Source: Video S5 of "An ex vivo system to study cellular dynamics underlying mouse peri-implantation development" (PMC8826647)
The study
The authors culture mouse embryos recovered at E4.5 in a Matrigel-collagen gel, after microsurgical removal of the mural trophectoderm, and image them live with an inverted light-sheet microscope to follow cells and tissues through peri-implantation stages.

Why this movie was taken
It shows a machine-learning pipeline that segments cells of the epiblast (EPI, the embryonic tissue) from their membrane signal, with manual selection and correction. One H2B-GFP;mT embryo is shown twice. Left: nuclei (H2B-GFP, green) and plasma membranes (membrane tdTomato, mT, magenta). Right: membrane signal in gray, overlaid with segmented EPI cells in arbitrary label colours (Glasbey palette); the colours do not report a measured quantity, and unsegmented cells stay gray. The movie covers the first 24 h of gel culture, one frame every 20 min; the printed clock is hours:minutes. Scale bar 50 µm. Whether each frame is a single plane or a projection is not stated.

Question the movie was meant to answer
How do the number, shape, orientation and arrangement of the segmented epiblast cells, and the form of the whole embryo, change, if at all, over the first day of culture?

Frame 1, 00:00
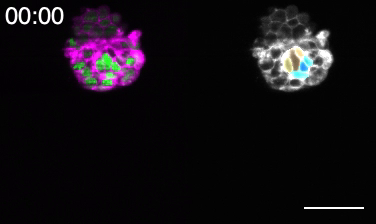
This is a mouse embryo at the implantation stage, with three lineages: epiblast, which will form the body, primitive endoderm, which covers the epiblast and becomes visceral endoderm, and polar trophectoderm, which sits over the epiblast and gives rise to extraembryonic ectoderm and ectoplacental cone. In other work, epiblast cells in contact with basement membrane polarise, gather into a rosette and open a lumen, while the tissues proliferate and the embryo elongates into an egg cylinder. Here the mural trophectoderm has been cut away and a Matrigel-collagen gel replaces the uterine surroundings, so the movie tests whether the epiblast grows and organises there.

At the start the embryo is compact, about 70 µm in each direction. About six segmented epiblast cells form a core roughly 25 µm across, packed without an obvious cavity. Their shapes are mixed: two neighbours are elongated along the embryo's long axis, another is flattened across it, and they do not yet converge on a common centre. Larger, rounder cells surround them, probably primitive endoderm on the free side. A cap of polygonal cells with weaker mT and H2B-GFP signal lies at the opposite end and is probably polar trophectoderm, though no lineage marker confirms this.

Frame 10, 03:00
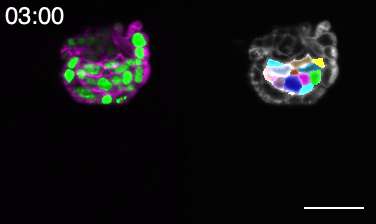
The main movement is in the probable polar trophectoderm, whose outward dome of weakly labelled cells sinks toward the epiblast. The dome still stands about 25–30 µm proud at 01:20, flattens by 02:20, and at 03:00 similar dim cells lie in a recess between two shoulders of brighter cells. This looks like invagination. In other work this tissue constricts apically and pushes on the epiblast (PMC7816124), although a study of intact embryos found no folding, only inversion of its polarity (PMC10157138). mT shows membranes, not contractility, so passive settling after the cut remains possible.

Below it, the epiblast becomes a broad, shallow cup rather than clearly multiplying. The jump from about six to a dozen or so segmented cells by 00:40 is too fast for division, so the earlier core was probably an off-centre section or incompletely segmented. From 00:40 the count stays roughly constant, while the epiblast widens from about 47 to 52 µm and its trophectoderm-facing side changes from domed to flat. Cells along that border lie across the embryo's long axis; those toward the free side stay compact.

A single layer, probably primitive endoderm, wraps the free side, and broken, condensed chromatin in one of its cells suggests division, though death is possible. No rosette or lumen is evident.

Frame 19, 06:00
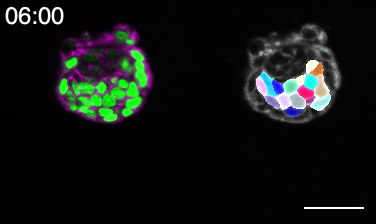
The epiblast is changing from a shallow cup into a deeper U as the probable polar trophectoderm continues inward and bulges into it. The border is still fairly flat at 04:00, then sinks from 04:40, with epiblast arms rising along both flanks by 05:20, one higher than the other. The steady deepening favours real tissue bending over a shifting section. In other work the epiblast fails to become a cup when the trophectoderm is removed (PMC7816124), so pressure from this tissue is a likely cause, though no force is reported here.

The epiblast widens from about 52 to 63 µm, and the whole embryo enlarges and rounds to about 80 µm. Cells that had lain across the long axis give way to compact polygons centrally and to longer, upright or oblique cells on the flanks, so orientation now follows the cup. Bright outer-layer nuclei line up beside the trophectoderm on the higher flank.

Proliferation contributes: at 04:00 a large, rounded epiblast cell holds paired chromatin plates, and at 05:40 two well-separated plates in a round cell of the higher arm show late anaphase. The segmented count rises only from about 13 to 16, partly within frame-to-frame variation. There is still no clear rosette or lumen; the concavity is filled by trophectoderm.

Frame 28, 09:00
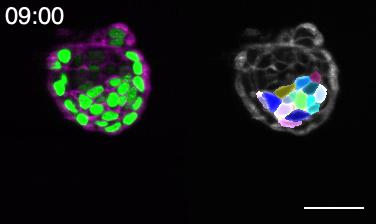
The probable polar trophectoderm is growing by division as well as pressing inward, and it spreads across the embryo's broad end while the epiblast loses its deep U and becomes an asymmetric wedge. One of its dim nuclei breaks into scattered, prometaphase-like chromatin at 06:20, and another holds compact, irregular chromatin at 08:00. Its cells become a clearer mass of polygons.

Both epiblast arms persist at 07:00. The concavity then opens on the lower flank, and by 08:40 the border slopes almost straight from a low flank to a high one. The lopsidedness was already present at 06:00, so this may be uneven trophectoderm growth, though a changed section could exaggerate it. The epiblast profile shrinks by about a fifth between 06:40 and 07:40 and then partly recovers, too quickly to be cell loss.

The outer layer, probably visceral endoderm or its precursor, now lines the flanks of both tissues. The embryo lengthens from about 70 to 80 µm, excluding the protruding knob, and its free end tapers, perhaps an early step toward a cylinder. The epiblast still shows about 16 profiles, so net proliferation is not evident. Border cells are stretched obliquely around smaller central profiles; these could be tapering cell ends, but no clear rosette or lumen exists.

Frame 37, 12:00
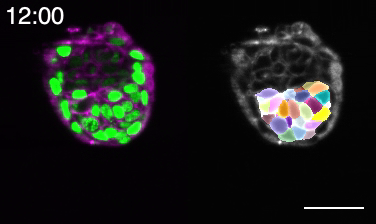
The epiblast is now clearly proliferating and filling out its low flank, turning the oblique wedge into a broad, round-bottomed block. A central cell has a prometaphase-like ring at 09:20. At 10:20 two chromatin plates stand apart in a rounded cell at the trophectoderm border, a clear anaphase, and another epiblast cell nearer the free end has ring-like chromatin at 12:00. A large, rounded cell near the border holds condensed chromatin at 11:00 and may be dividing at 11:20. Segmented profiles rise from about 16 to about 24 while the epiblast's area in this section grows by about 40%, so a larger cross-section or fuller segmentation explains part of the rise.

The trophectoderm adds cells too: one of its dim, rounded cells holds condensed chromatin at 11:00. The border is still oblique at 10:00 but much more level by 10:40, and stays so. In other work this interface straightens as the epiblast takes its cup shape (PMC7816124).

The embryo gains roughly 10 µm in length, mostly by extending the epiblast end. Growth therefore adds to elongation, perhaps guided by the surrounding endoderm. By 12:00 several central cells stand upright side by side, whereas border cells lie flatter. This hints at columnar organisation, but their tips share no centre and no lumen is evident.

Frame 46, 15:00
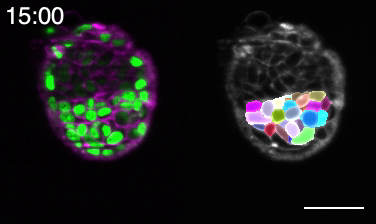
The embryo keeps elongating, now through growth in both of its compartments. The probable polar trophectoderm, the future extraembryonic ectoderm, deepens from about 38 to 48 µm, and coarse, mitotic-looking chromatin in its dim nuclei at 12:20–12:40 suggests that it is dividing. The epiblast end with its endoderm extends by a further 8 µm or so, most of it before 14:00. Together they lengthen the embryo from roughly 88 to 100 µm, excluding the protruding cap.

The epiblast broadens from about 62 to 75 µm by 14:00 and keeps its depth until 14:20. Its profile then loses about a fifth of its area in 40 minutes and looks shallow at 15:00. Pressure from the trophectoderm would hardly act so abruptly, so a shifted section or incomplete segmentation is likelier.

The epiblast is still dividing: condensed, plate-like chromatin lies among its cells at 13:20, and irregular clumps at 14:40 may be another mitosis or a dying cell. Segmented profiles nevertheless stay in the mid-twenties at the end. A raised flank at 13:00–13:20 has subsided by 14:40.

Cell orientations remain mixed, without a sustained rosette. The dark round profile on one flank at 15:00 is segmented as a cell, and the dark crescent at the tip contains flattened nuclei, so neither is convincing evidence of a lumen.

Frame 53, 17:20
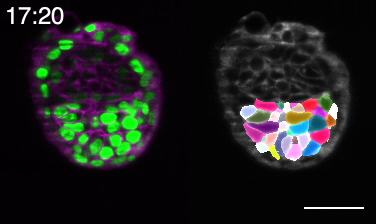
The epiblast begins to align around an interior region, an arrangement that could precede a rosette. By 17:00–17:20, cells on one flank lie lengthwise toward the middle, while those at the free end stand upright. Small profiles between them may be tapering cell ends. Basement membrane contact probably guides this polarity, but the opposite flank stays compact, trophectoderm-facing cells lie flat, and no lumen is visible.

The epiblast widens from about 73 to 82 µm. Its profile is deep again by 16:00, a recovery fast enough to be partly a change of section. The trophectoderm keeps about the same depth, so the modest lengthening, to about 105 µm, comes mainly from the epiblast end.

Proliferation contributes: an epiblast cell at the trophectoderm border is rounded at 15:20–15:40, and paired chromatin plates there at 16:00 suggest it entered anaphase. Segmented profiles rise from about 25 to the low thirties, partly through fuller segmentation or a shifted section.

From 15:20 to 17:20 bright nuclei form a nearly continuous arc over the trophectoderm's roof, so the outer layer is probably closing around it, although some roof cells may belong to the cap. Paired plates there at 17:20 suggest division. A thin-walled vesicle on the cap deflates by 16:20 and swells again by 17:20.

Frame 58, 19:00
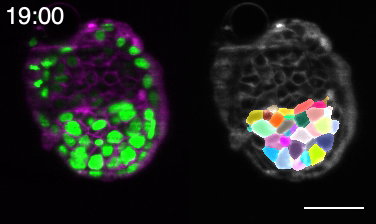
The epiblast's alignment sharpens briefly and then breaks up before it becomes a full rosette. At 17:40–18:00 upright cells at the free end and lengthwise cells on one flank meet at an mT-rich junction in the interior, a partial convergence. By 18:40–19:00 that junction has faded and compact polygons surround smaller central profiles. Rearrangement and mitotic rounding could disrupt the alignment, though a shifting section could also change which cells appear. No lumen is evident.

An epiblast cell near the trophectoderm is large and round at 18:20, with a prometaphase-like chromatin ring. In the outer endoderm layer, ring-like chromatin at 18:40 is followed by two separated condensed masses nearby at 19:00, probably the same cell completing anaphase. Epiblast profiles nevertheless remain around thirty.

The trophectoderm deepens from about 45 to 50 µm and the embryo lengthens to about 110 µm, while the epiblast, still about 50 µm deep, tapers along one flank. There the outer layer bulges away, suggesting local separation. The vesicle on the cap expands from about 20 to 35 µm, and nuclei sit on its wall at 18:20–18:40, so it seems to be lined by cells. Fluid pumping by trophectoderm is a probable cause.

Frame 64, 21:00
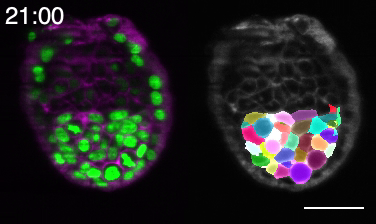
The epiblast is growing into a broad, round-bottomed cup of cells, with proliferation still outpacing any visible polarisation. A metaphase-like chromatin bar lies in a large flank cell at 19:40, and at 21:00 three epiblast cells are rounded: one at the free end, one beside it and one near the opposite flank, the last two with clearly condensed, irregular chromatin. Segmented profiles reach roughly the mid-thirties, though the count still varies between frames.

The epiblast deepens modestly, by about 5 µm. Its tapered flank fills out by 20:00, and the outer layer's bulge there disappears, so the suspected separation was temporary or confined to another section. The trophectoderm border levels by 20:20. Most epiblast cells are compact polygons without a shared centre, and no rosette or lumen is evident; mitotic rounding may interrupt alignment.

The cap vesicle has collapsed by 19:20. A low membrane tent remains where it stood, with small bright chromatin fragments beside it through 19:40, so rupture with death of some nearby cells is more likely than drift out of the plane. The cap then settles into a smoother dome as the whole embryo lengthens by roughly 10 µm, with growth in both epiblast and trophectoderm regions.

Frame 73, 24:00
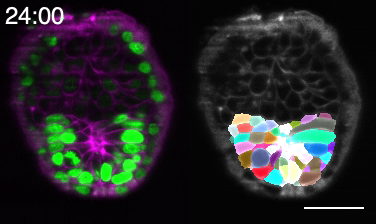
The epiblast now organises into a rosette, its first sustained collective polarity. At 21:20 its cells are still mostly compact, though some on one flank are drawn out obliquely. By 22:00–22:40 membranes from the flanks and free end already converge on an mT-rich point near the trophectoderm border, and this point strengthens through 23:20. At 24:00 tapered cells radiate from a bright focus, with their nuclei in a horseshoe around a nucleus-poor centre. The focus probably reflects many narrow apical ends crowded together. In other work, basement membrane signals through β1-integrin orient this polarity (PMC3991392). Two hours of build-up support real rearrangement, although a shifted section may sharpen the last step. A dark round profile beside the point at 22:00 is gone by 22:20, so it was more likely a rounded cell than a lasting lumen; no open lumen is visible.

Division continues alongside: plate-like chromatin lies in rounded cells at 22:00, 22:40 and 23:20, and a ring-like, prometaphase figure at 24:00. Segmented profiles stay in the mid-to-upper thirties, while the epiblast widens from about 85 to 90 µm and keeps its depth of about 60 µm. The border dips above the focus. The trophectoderm's membranes also fan from its midline, hinting that this tissue is organising too.

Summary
The epiblast grows between two partner tissues: polar trophectoderm, probably becoming extraembryonic ectoderm, and an outer endoderm layer that comes to wrap both. Lineage is inferred from position, as no marker is shown.

The trophectoderm starts as an outward dome, sinks inward by 03:00 and bulges into the epiblast, which forms a U by 06:00, an oblique wedge by 09:00 and a block by 12:00. In other work trophectoderm contractility shapes the epiblast this way (PMC7816124), though whether the tissue folds is disputed (PMC10157138). Later, both compartments lengthen the embryo. Mitotic chromatin in epiblast (05:40, 10:20, 16:00, 24:00), trophectoderm (06:20) and outer layer (18:40–19:00) shows that growth includes division.

Epiblast alignment appears at 17:00–18:00 but is lost by 19:00. It builds again from 22:00, and by 24:00 tapered cells radiate from a membrane-rich focus. In other work, basement membrane signals polarise such rosettes before a lumen opens (PMC3991392). No open lumen is visible here; in the paper's 48 h movie of the same embryo, the rosette persists and a cavity is open by about 27 h.

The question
The movie answers partly. Segmented epiblast profiles rise from about six to the mid-to-upper thirties, and mitoses support real proliferation. The early jump by 00:40 is too fast for division, and an unknown, possibly shifting section prevents a true cell count.

Cell shape and arrangement change more clearly: mixed, compact polygons (00:00, 15:00, 19:00) become elongated cells pointing at a shared centre (22:00–24:00). Crowded membranes make individual outlines near that centre uncertain.

With its cap, the embryo grows from about 70 × 70 to 155 × 135 µm. Its aspect ratio rises only modestly, so enlargement dominates and an egg cylinder is at most beginning.

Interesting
1. The trophectoderm keeps dim H2B-GFP, while outer-layer nuclei at the same level stay bright (15:00, 24:00), arguing against depth alone. Its mT is weaker than the epiblast's too, so histone dilution cannot be the whole explanation; lower transgene expression may be. CDX2, OCT4 and GATA6 staining with reporter RNA measurement would test it.

2. At 24:00 the rosette focus lies close to the trophectoderm border, which dips there, and trophectoderm membranes fan from their own midline. In the longer movie cavities open in both tissues by about 27 h. The tissues may coordinate their polarity; in other work the trophectoderm also gains an inner apical domain (PMC10157138). Cause and timing are uncertain. Volumetric imaging with PODXL, aPKC and laminin, plus laser cuts at the border, would help.

3. A thin-walled vesicle on the cap appears by 14:40, deflates at 16:20, refills to about 35 µm by 19:00 and collapses at 19:20, leaving chromatin fragments. Nuclei on its wall favour pumping trophectoderm that leaks and reseals over a bleb from one damaged cell. Its cycle is clear, its origin uncertain. Ouabain, a junction marker and a death dye could separate these.

